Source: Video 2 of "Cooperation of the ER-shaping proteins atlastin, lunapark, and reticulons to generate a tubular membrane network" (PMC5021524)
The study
The authors use live imaging of stable human U2OS cell lines, and frog (Xenopus) egg extracts, to ask what three kinds of protein do in shaping the endoplasmic reticulum (ER): atlastins (ATL, membrane-anchored GTPases that fuse ER membranes), reticulons and lunapark.

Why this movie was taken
It is one of two movies of cells with impaired atlastin. The U2OS cell stably expresses GFP-ATL-1 K80A, a GTPase-defective mutant used as a dominant negative against the cell's own atlastin. The caption names no other marker, so the grey-scale signal is presumably this GFP fusion, an ER membrane protein. The caption mentions no drug treatment. Single panel, spinning-disk confocal, one frame every 0.05 s for 5 s (100 frames), shown at real speed (20 frames per s). The full image is 87 × 66 µm; no clock or scale bar is seen in the frames checked.

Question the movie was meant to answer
What shape does the labelled ER have in different parts of a cell expressing this mutant, and how does it move, if at all, over a few seconds?

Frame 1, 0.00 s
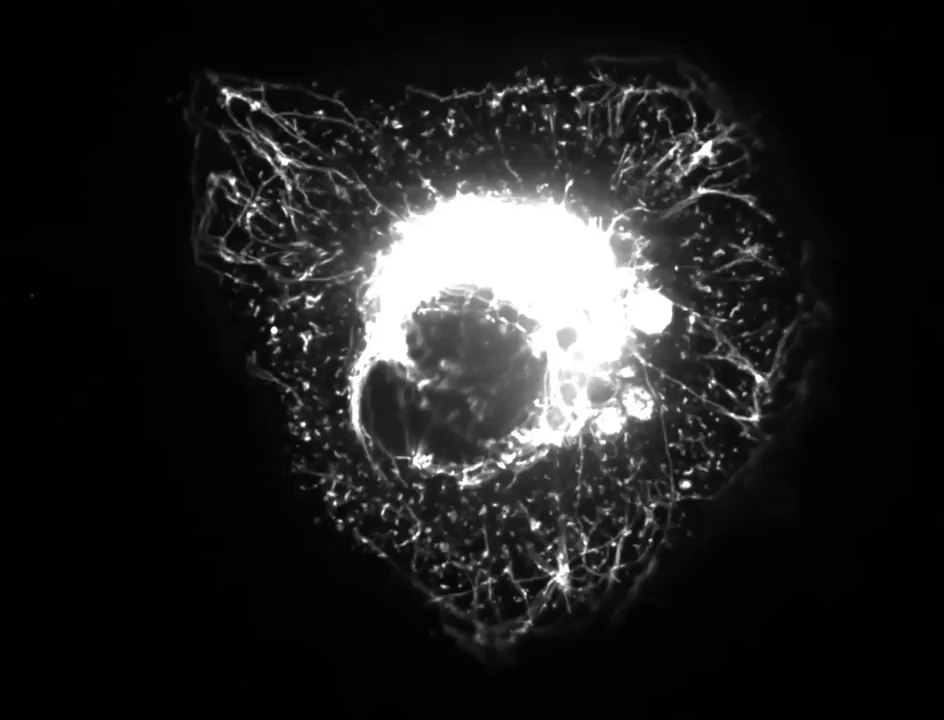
The ER is normally one continuous membrane system: the nuclear envelope, sheets concentrated around it, and a peripheral net of tubules joined by three-way junctions. Reticulons help keep tubules highly curved, and lunapark sits at many junctions. Atlastins in facing membranes pair and use GTP to fuse them, making new connections as motors and growing microtubules pull tubules about. Here GFP-ATL-1 K80A both reports the membrane it sits in and should block the cell's own atlastin, so the movie tests what ER shape and motion remain when fusion is impaired.

This cell has lost the usual even network. Toward the cell's corners, the ER persists as long, sparsely branched tubules; some converge on bright star-like foci, and in the best-preserved corner others appear to enclose a few coarse polygons, so network is reduced there rather than absent. Much of the cytoplasm between holds only short pieces and puncta, suggesting fragmentation, although thin links could be too dim or lie outside the optical section. Beside and around the dark, probably nuclear, region, the fusion protein is massed so densely that the signal saturates and hides whether the membrane is sheets or packed tubules. Rounded, label-poor spaces within it are probably vacuoles or other excluded organelles. A single frame cannot show whether the pieces are free to move; the next seconds can.

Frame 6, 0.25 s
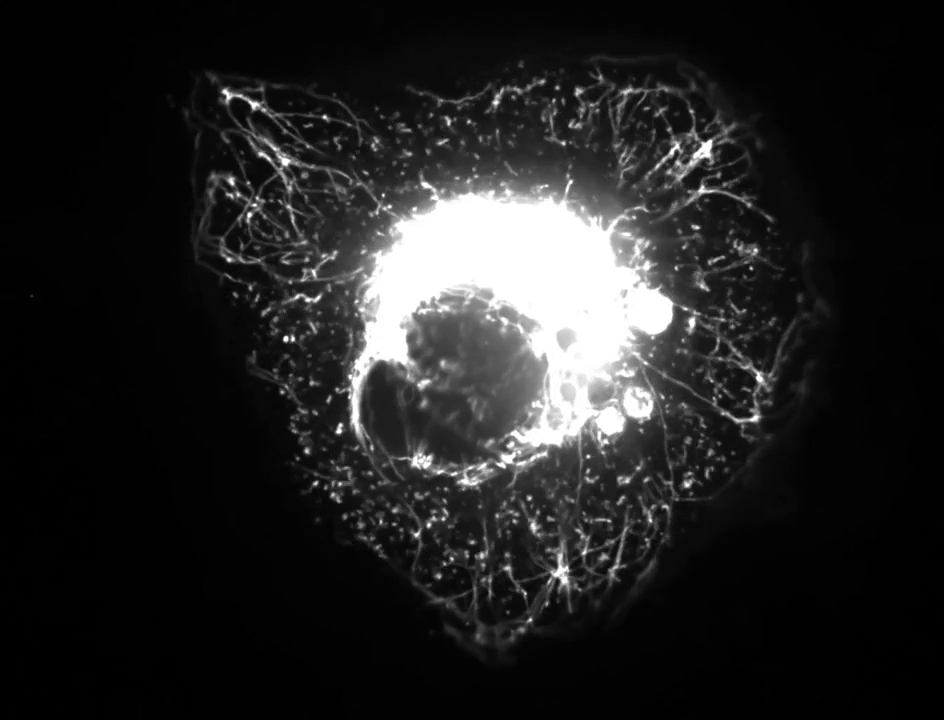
The small ER pieces in the cytoplasm are moving freely, which supports real fragmentation rather than a network whose links are too dim to see. Within a quarter second nearly all the puncta and short rods beside and below the nuclear region have rearranged, with neighbours going different ways and no shared drift. One bright punctum on the cell flank can be followed through every frame: it ends about 1.3 µm from its start after an irregular path of about 2.5 µm, including one step of about 1 µm in 0.05 s. Motors usually carry cargo at around 1 µm/s, so this looks like thermal diffusion of small untethered vesicles and tubule stubs. Some blinking must come from pieces tumbling or leaving the optical section.

The long tubules and star-like foci in the corners keep their positions and merely flex, so they are probably held along microtubules or at shared attachment points. Two states of ER therefore coexist: anchored tubules and loose fragments. With atlastin impaired, fragments that meet would be expected to rejoin poorly, and one meeting begins here: by 0.25 s the same punctum lies side by side with a second compact piece, about 0.65 µm apart between centres, and they are still two separate bodies.

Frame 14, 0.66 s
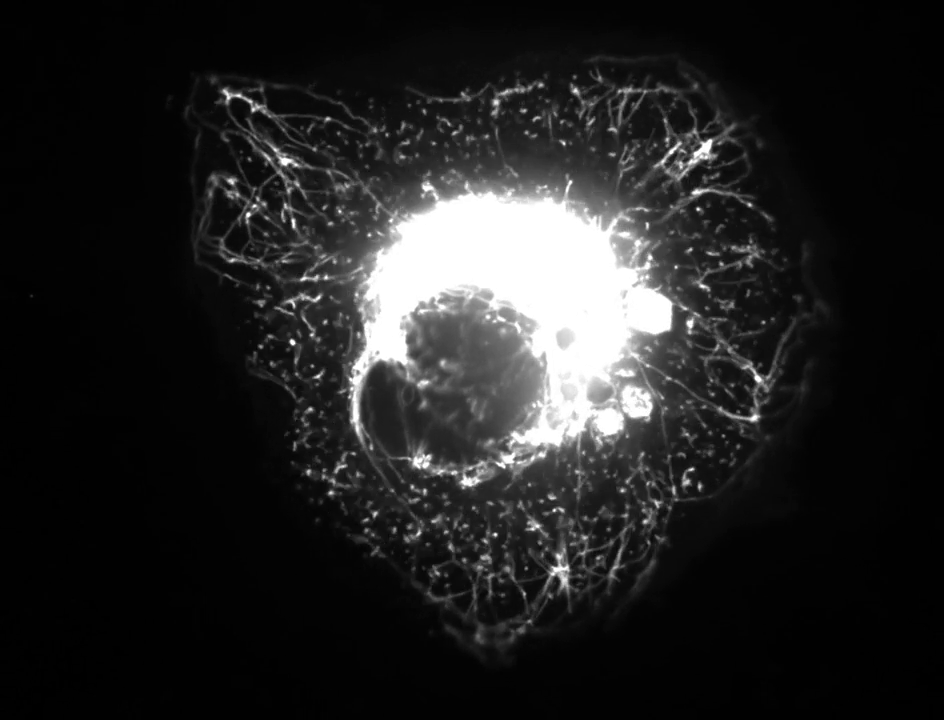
The ER stays divided into loose fragments and held tubules, with no sign of a network re-forming. Beside and below the nuclear region, the puncta and short rods are reshuffled from one frame to the next, but their overall territory is unchanged and they do not stream toward or away from the nucleus, as expected for diffusion rather than organised transport. The bright punctum on the cell flank now stays within about a micrometre. Other small pieces come up against it, and at 0.51 s it has a short tail that is gone by 0.56 s, so a rod probably brushed past it without lasting attachment; saturation hides whether any membrane was added.

A pair of thin tubules runs from the nuclear rim into this fragment-rich zone. The outer one shows almost unbroken at 0.66 s, about 10 µm long, ending near another held, branched piece, so an intact tubule crosses the zone in which fragments diffuse. The inner one meets a short bridging tubule from a bright patch on the rim and sends an arm of about 2 µm beyond that junction. Mobility thus depends on attachment as well as on cell region. The star-like foci also hold their places. The loose pieces show no obvious lengthening or drop in number, consistent with impaired fusion, but 0.4 s is too short to measure fusion.

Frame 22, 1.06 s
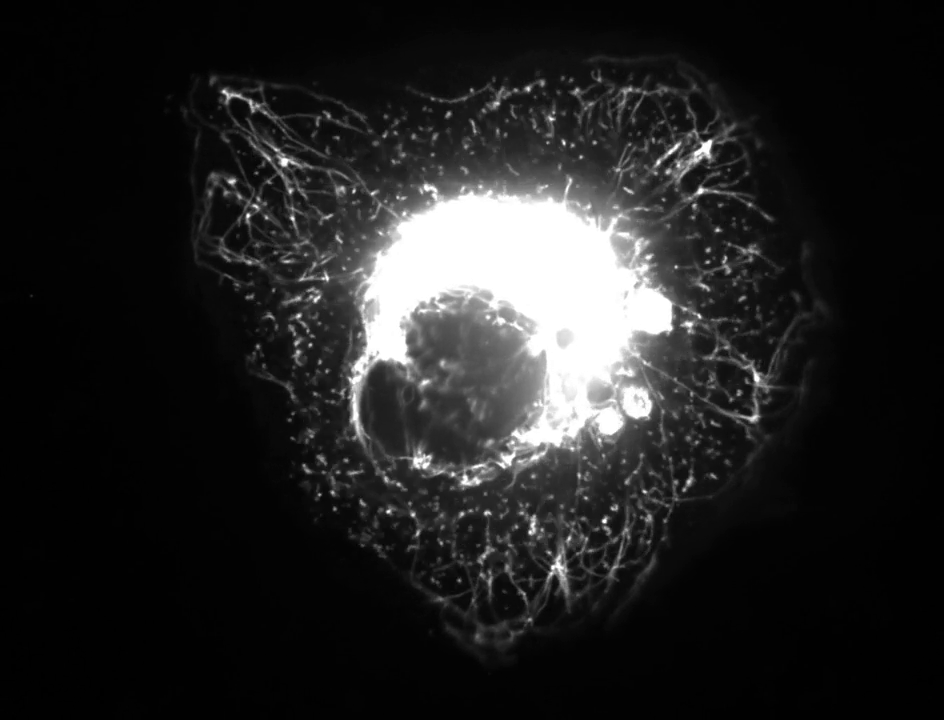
The ER continues in the same divided state, and the membrane at the nucleus now gives a useful contrast: it barely moves while fragments a few micrometres away are completely rearranged. The patches, fine ring and thin strand within the dark nuclear region keep their shapes and positions throughout, so the shuffling is not the cell or the focus jumping. These features are probably folds of the nuclear envelope or ER pressed against it, held by the nucleus.

One held structure is changing. The arm beyond the inner tubule's junction, just off the nuclear rim, has shortened from about 2 µm at 0.66 s to about 1 µm, while the junction and its bridging tubule stay in place. It is probably retracting into the junction under membrane tension, although tilting out of the optical section would look similar. The outer strand needs the same caution: its far part fades, reappears along much the same course, and fades again, which suggests bending out of the section rather than breaking and rejoining. Some short pieces could likewise be visible parts of longer tubules, though the independent wandering of most puncta still favours real fragments. The star-like foci stay in place while their arms flex, and no lasting new connection can be identified.

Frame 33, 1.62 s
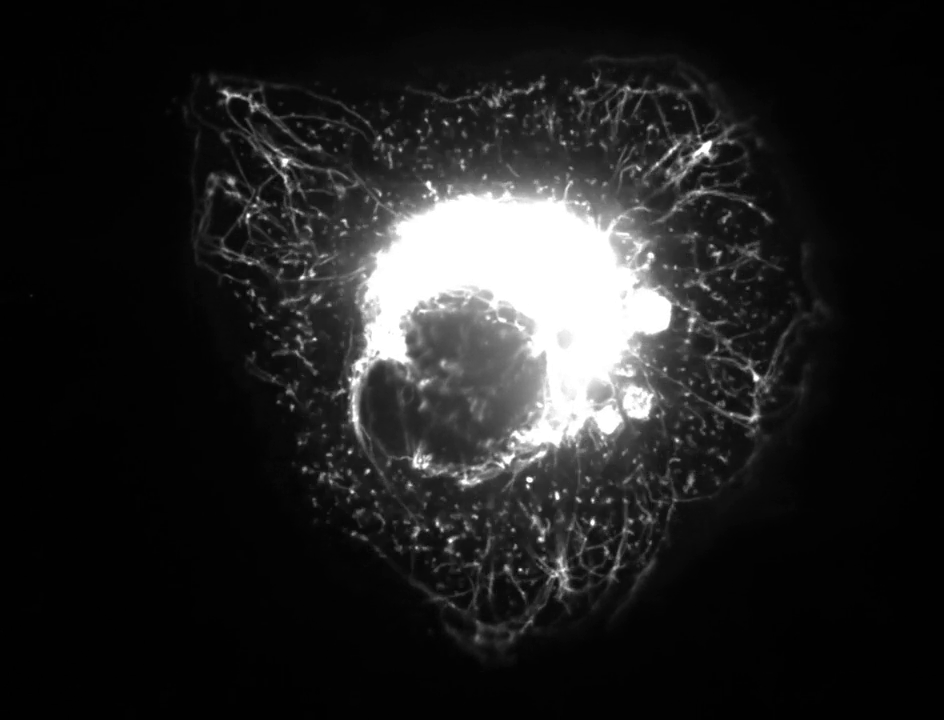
The ER remains divided into drifting fragments and held tubules, but a junction beside the nucleus is being remodelled. The inner tubule's arm, already short at 1.06 s, is down to a stub by about 1.4 s, and the stub now points toward the neighbouring outer strand instead of into the fragment zone. The outer strand, by contrast, again shows as one long line through that zone at 1.62 s, about as far as at 0.66 s. Its far part therefore comes and goes along one path, as expected if it bends in and out of the optical section while staying anchored, whereas the arm has not come back. The arm's loss is more likely retraction, though a lasting tilt out of focus cannot be ruled out. The lower star-like focus holds its place while its arms bend.

Many loose pieces are short rods, hooks or curls rather than simple dots, and most of the brightest compact spots come and go within about a tenth of a second; the flank punctum of the first 0.7 s was an exception. Some are probably short tubules tumbling and briefly seen end-on; others may be true vesicles. Membrane can therefore apparently keep a narrow, tubule-like form after losing its connections, perhaps stabilised by reticulons, although resolution hides the true diameter and reticulons are not labelled here.

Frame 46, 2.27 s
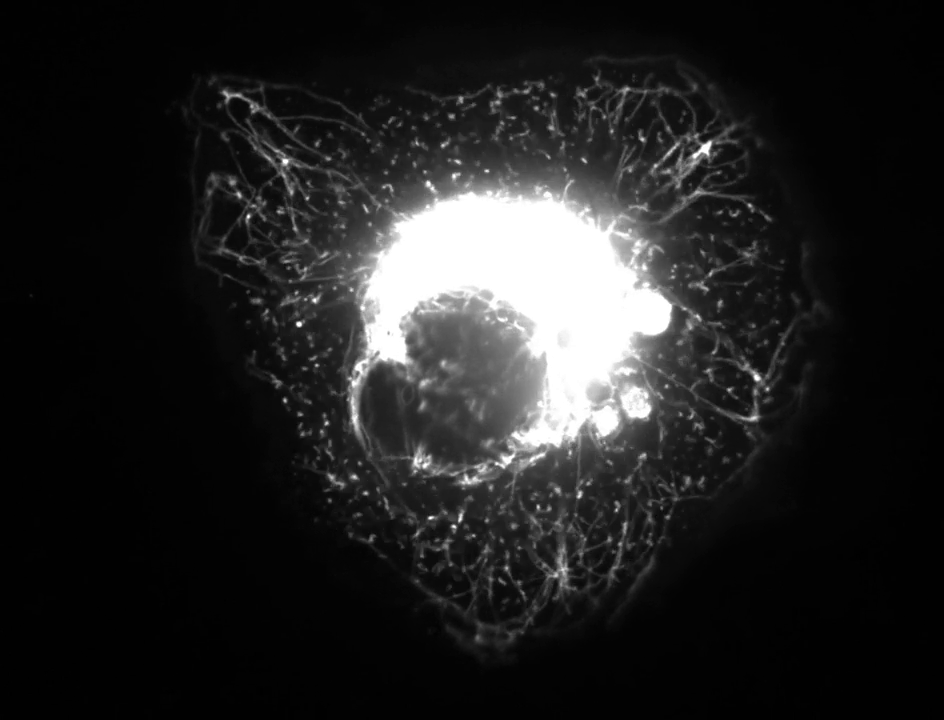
The ER keeps its two populations, but the held tubules beside the nucleus have changed their layout. The bridging tubule from the bright patch on the rim used to meet the inner tubule; from about 2.0 s it extends roughly a micrometre further and ends at or across the outer strand, while the inner tubule's old arm is gone. The simplest reading is that an existing three-way junction slid outward as the arm shortened. Mobile junctions and tension-driven tubule shrinkage are proposed to shape peripheral ER generally (PMC11494354), and sliding needs no new fusion. Projection cannot show whether the bridge truly joins the strand or only crosses it.

One loose piece stands out because it moves so little. On the cell flank beside the nucleus, a compact round punctum is bright from about 1.7 s and, apart from a dip near 2.15 s, stays within roughly half a micrometre while the rods and dots around it rearrange. A tumbling tubule seen end-on would be unlikely to stay so round and bright, so this is more probably a vesicle or compact knot of ER membrane, either larger than its neighbours or loosely tethered.

Peripheral ER has lost nearly half its contrast since the start, probably by bleaching, so faint links are now easier to miss. Label-poor spaces in the perinuclear mass meanwhile fill in; membrane movement or slight focus drift could cause that.

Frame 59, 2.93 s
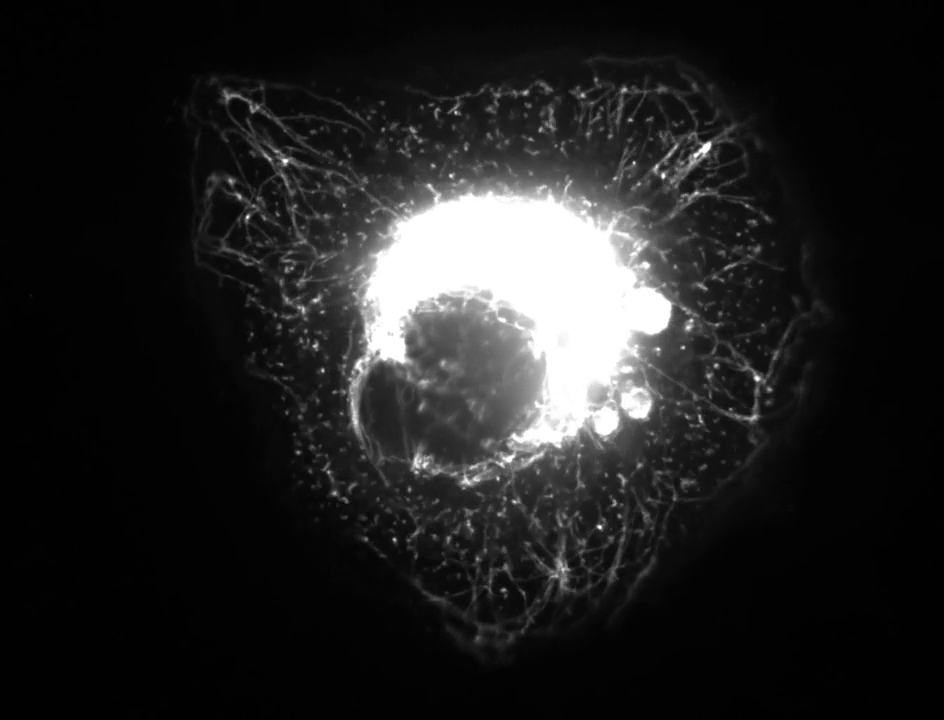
The ER stays in its divided state, with no wider network re-forming, and the round punctum on the cell flank shows how weakly the loose pieces are held. It is gone from its place by about 2.4 s and does not clearly return, so it probably left the optical section; the loose tether I suggested is now less likely, though its relatively slow movement still fits a vesicle or compact knot. A similar round punctum appears just below the nuclear rim near 2.6 s, beside a held tubule, stays within about 0.7 µm for 0.2 s, and is lost by 2.9 s. It is too far from the first to be the same piece. The tubule beside it keeps its place before and after, so the meeting leaves no visible join.

The held tubules behave differently. The thin strand alongside the nucleus keeps its course, the bridging tubule still reaches it, and the lower star-like focus stays put. Near the upper focus beyond the dense perinuclear membrane, several tubules lie nearly parallel, as they have since the start, probably following shared microtubules, which are unlabelled. They run side by side without any visible merger, but diffraction could hide small contacts, so this does not demonstrate failed fusion.

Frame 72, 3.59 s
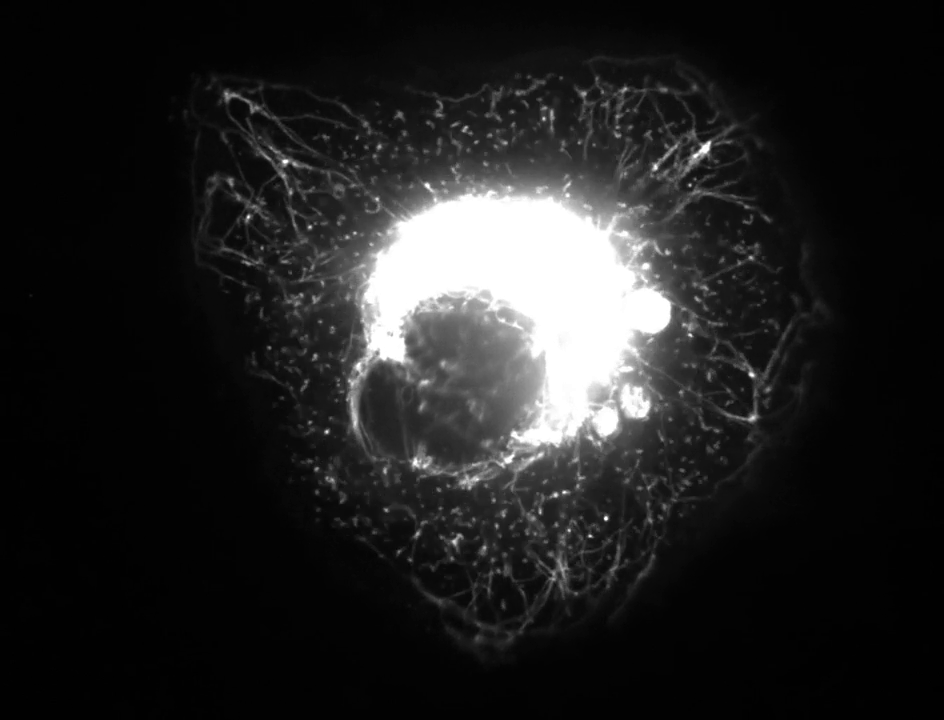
The ER keeps its two states, with the loose fragments still diffusing and the held tubules bending about fixed points. The lower star-like focus looks less compact, mainly because it has dimmed steadily since the start along with the other peripheral tubules, probably by bleaching, so its separate curved arms now show. Its centre has hardly moved, so its attachment probably persists while the arms bend or leave the optical section. The strand beside the nucleus is also flexing: its outer tip, visible repeatedly until about 3.5 s, is now missing while its base stays along the nuclear rim.

Below the nucleus, rods and dots rearrange almost completely. Toward the cell flank, however, a small clump stays recognisable from about 3.2 s onward as its pieces change shape, at a site where short branched pieces have recurred since the first frames. It is perhaps a tangled or tethered bit of ER, so not every fragment moves equally freely. Some pieces form hooks or tiny rings, more likely curled tubules or vesicles than new network polygons. I cannot identify a lasting fusion.

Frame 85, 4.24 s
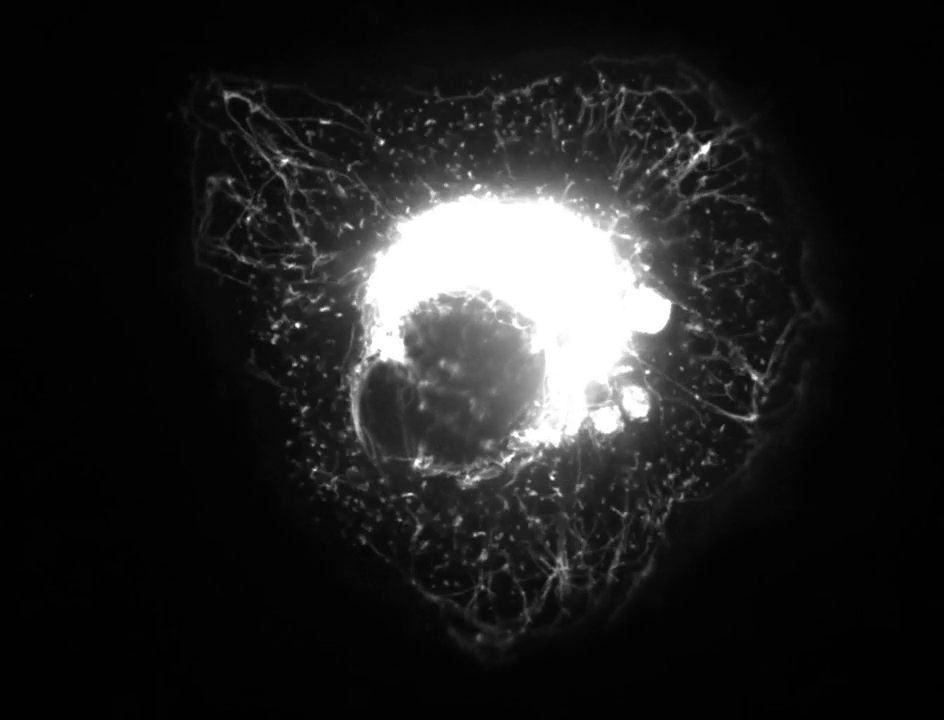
The ER stays split between loose fragments and held tubules, and the strand beside the nucleus again behaves as an anchored tubule. Its outer tip, missing at 3.59 s, is back by about 3.7 s and shows again several times along the same course, so its loss was probably bending out of the optical section rather than breakage. The lower star-like focus likewise keeps its centre while its splayed arms rearrange.

Among the loose pieces, a round bright punctum appears on the cell flank beside the nucleus at about 3.7 s and is still there at 4.24 s, staying within roughly a micrometre and dipping in brightness near 4.0 and 4.1 s, while neighbouring rods reshuffle. Other pieces lie against it, as at 3.74 s, yet it shows round and separate again in the next frame. It could be the compact piece seen at 1.7–2.3 s returning to focus, since it lies within about a micrometre of that place, but the gap prevents identification. The small clump below it keeps its site but spreads and becomes harder to recognise at about 4.2 s, so any tether is probably loose. Fragment mobility thus probably depends on size and entanglement. No encounter yields a lasting connection that I can identify.

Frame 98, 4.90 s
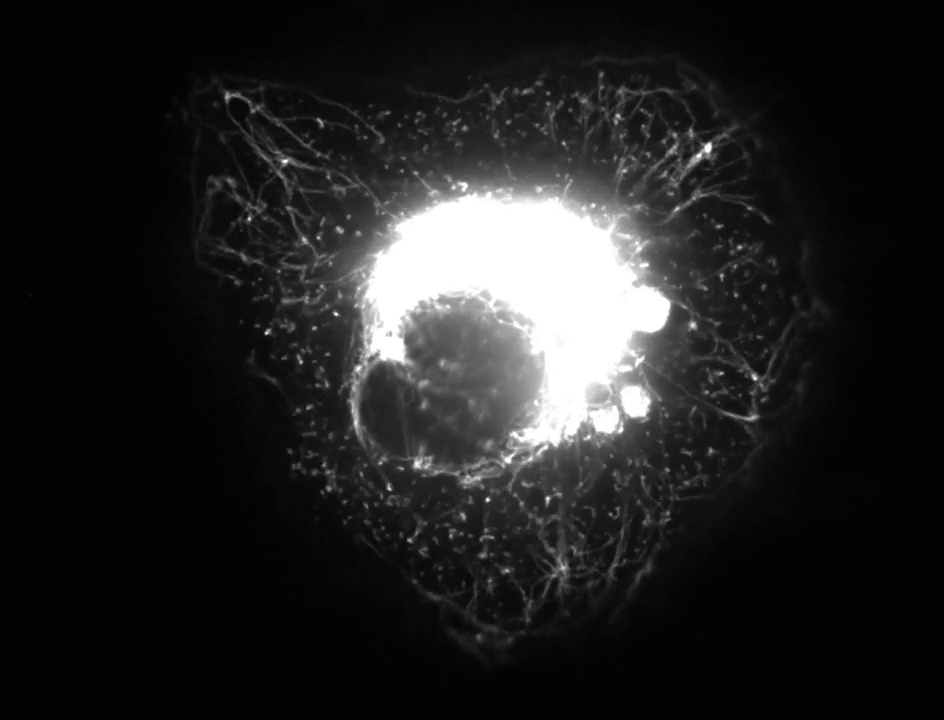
The ER nears the end of the movie as it began, divided into mobile fragments and held tubules, and the strand beside the nucleus is again in view. From about 4.4 s it stays visible along its usual course from the nuclear rim, and at 4.90 s it reaches a few micrometres into the fragment zone and finishes in a small bright spot, well short of the length it showed at 0.66 and 1.62 s. The spot is therefore probably a fragment lying against it or a point where it leaves the optical section, rather than a true free end. The bridging tubule from the rim still reaches the strand, so the layout adopted by about 2.0 s has lasted.

On the cell flank, the small clump looks compact and branched again at about 4.3–4.5 s in the same place, so it is probably a tethered scrap of ER rather than a chance gathering of loose pieces. The lower star-like focus keeps its centre while its arms bend, and nearby rods and dots are reshuffled without net drift. Apart from that shifted junction, I can identify no lasting join. This fits impaired atlastin leaving fragments unable to rejoin the network, but one cell without a control cannot show cause, and the movie does not show how the fragments formed.

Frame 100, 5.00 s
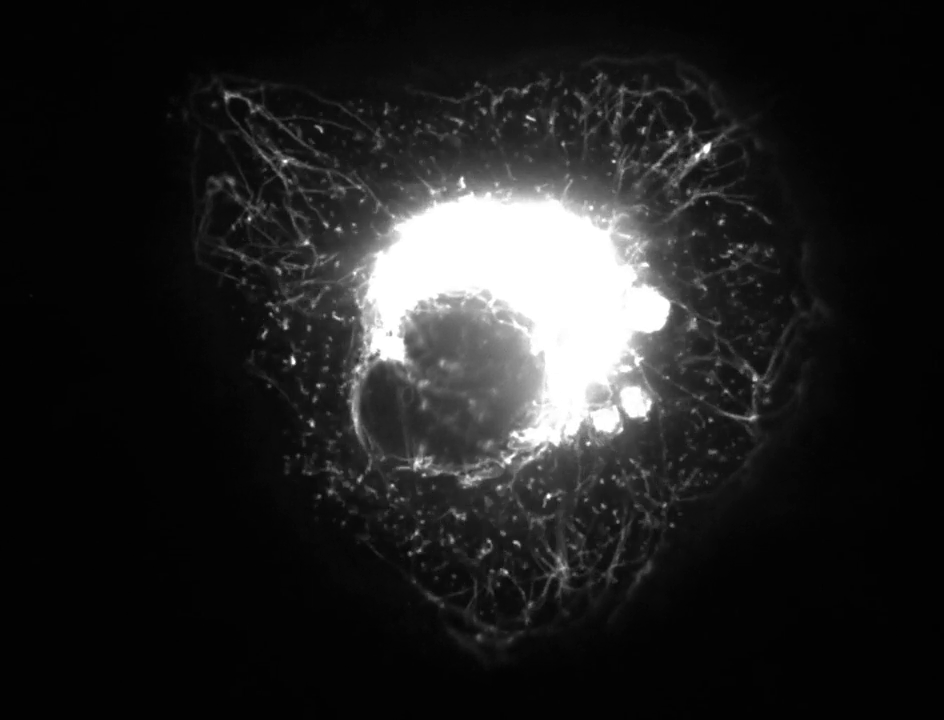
The ER stays divided between loose fragments and held tubules in this last tenth of a second, and the strand beside the nucleus shows why an apparent tip cannot be trusted. At 4.95 s it continues faintly beyond its earlier end, along the course toward the held, branched piece it reached at 0.66 s. By 5.00 s that outer stretch is gone and the strand seems to fork just off the nuclear rim. The bright spot at 4.90 s was therefore probably not a free end, but a fragment or an in-focus bend on a longer tubule. The fork could be two neighbouring tubules splaying apart or a fragment lying across one, so it is not evidence of branching or fusion.

Below the nuclear rim, a tubule seen in parts since about 4.8 s curves around several fragments, but it cannot be traced all the way round, so whether it closes a polygon is unresolved. Rods and dots reshuffle again, while the lower star-like focus and nuclear envelope hold still, consistent with diffusion among anchored membrane.

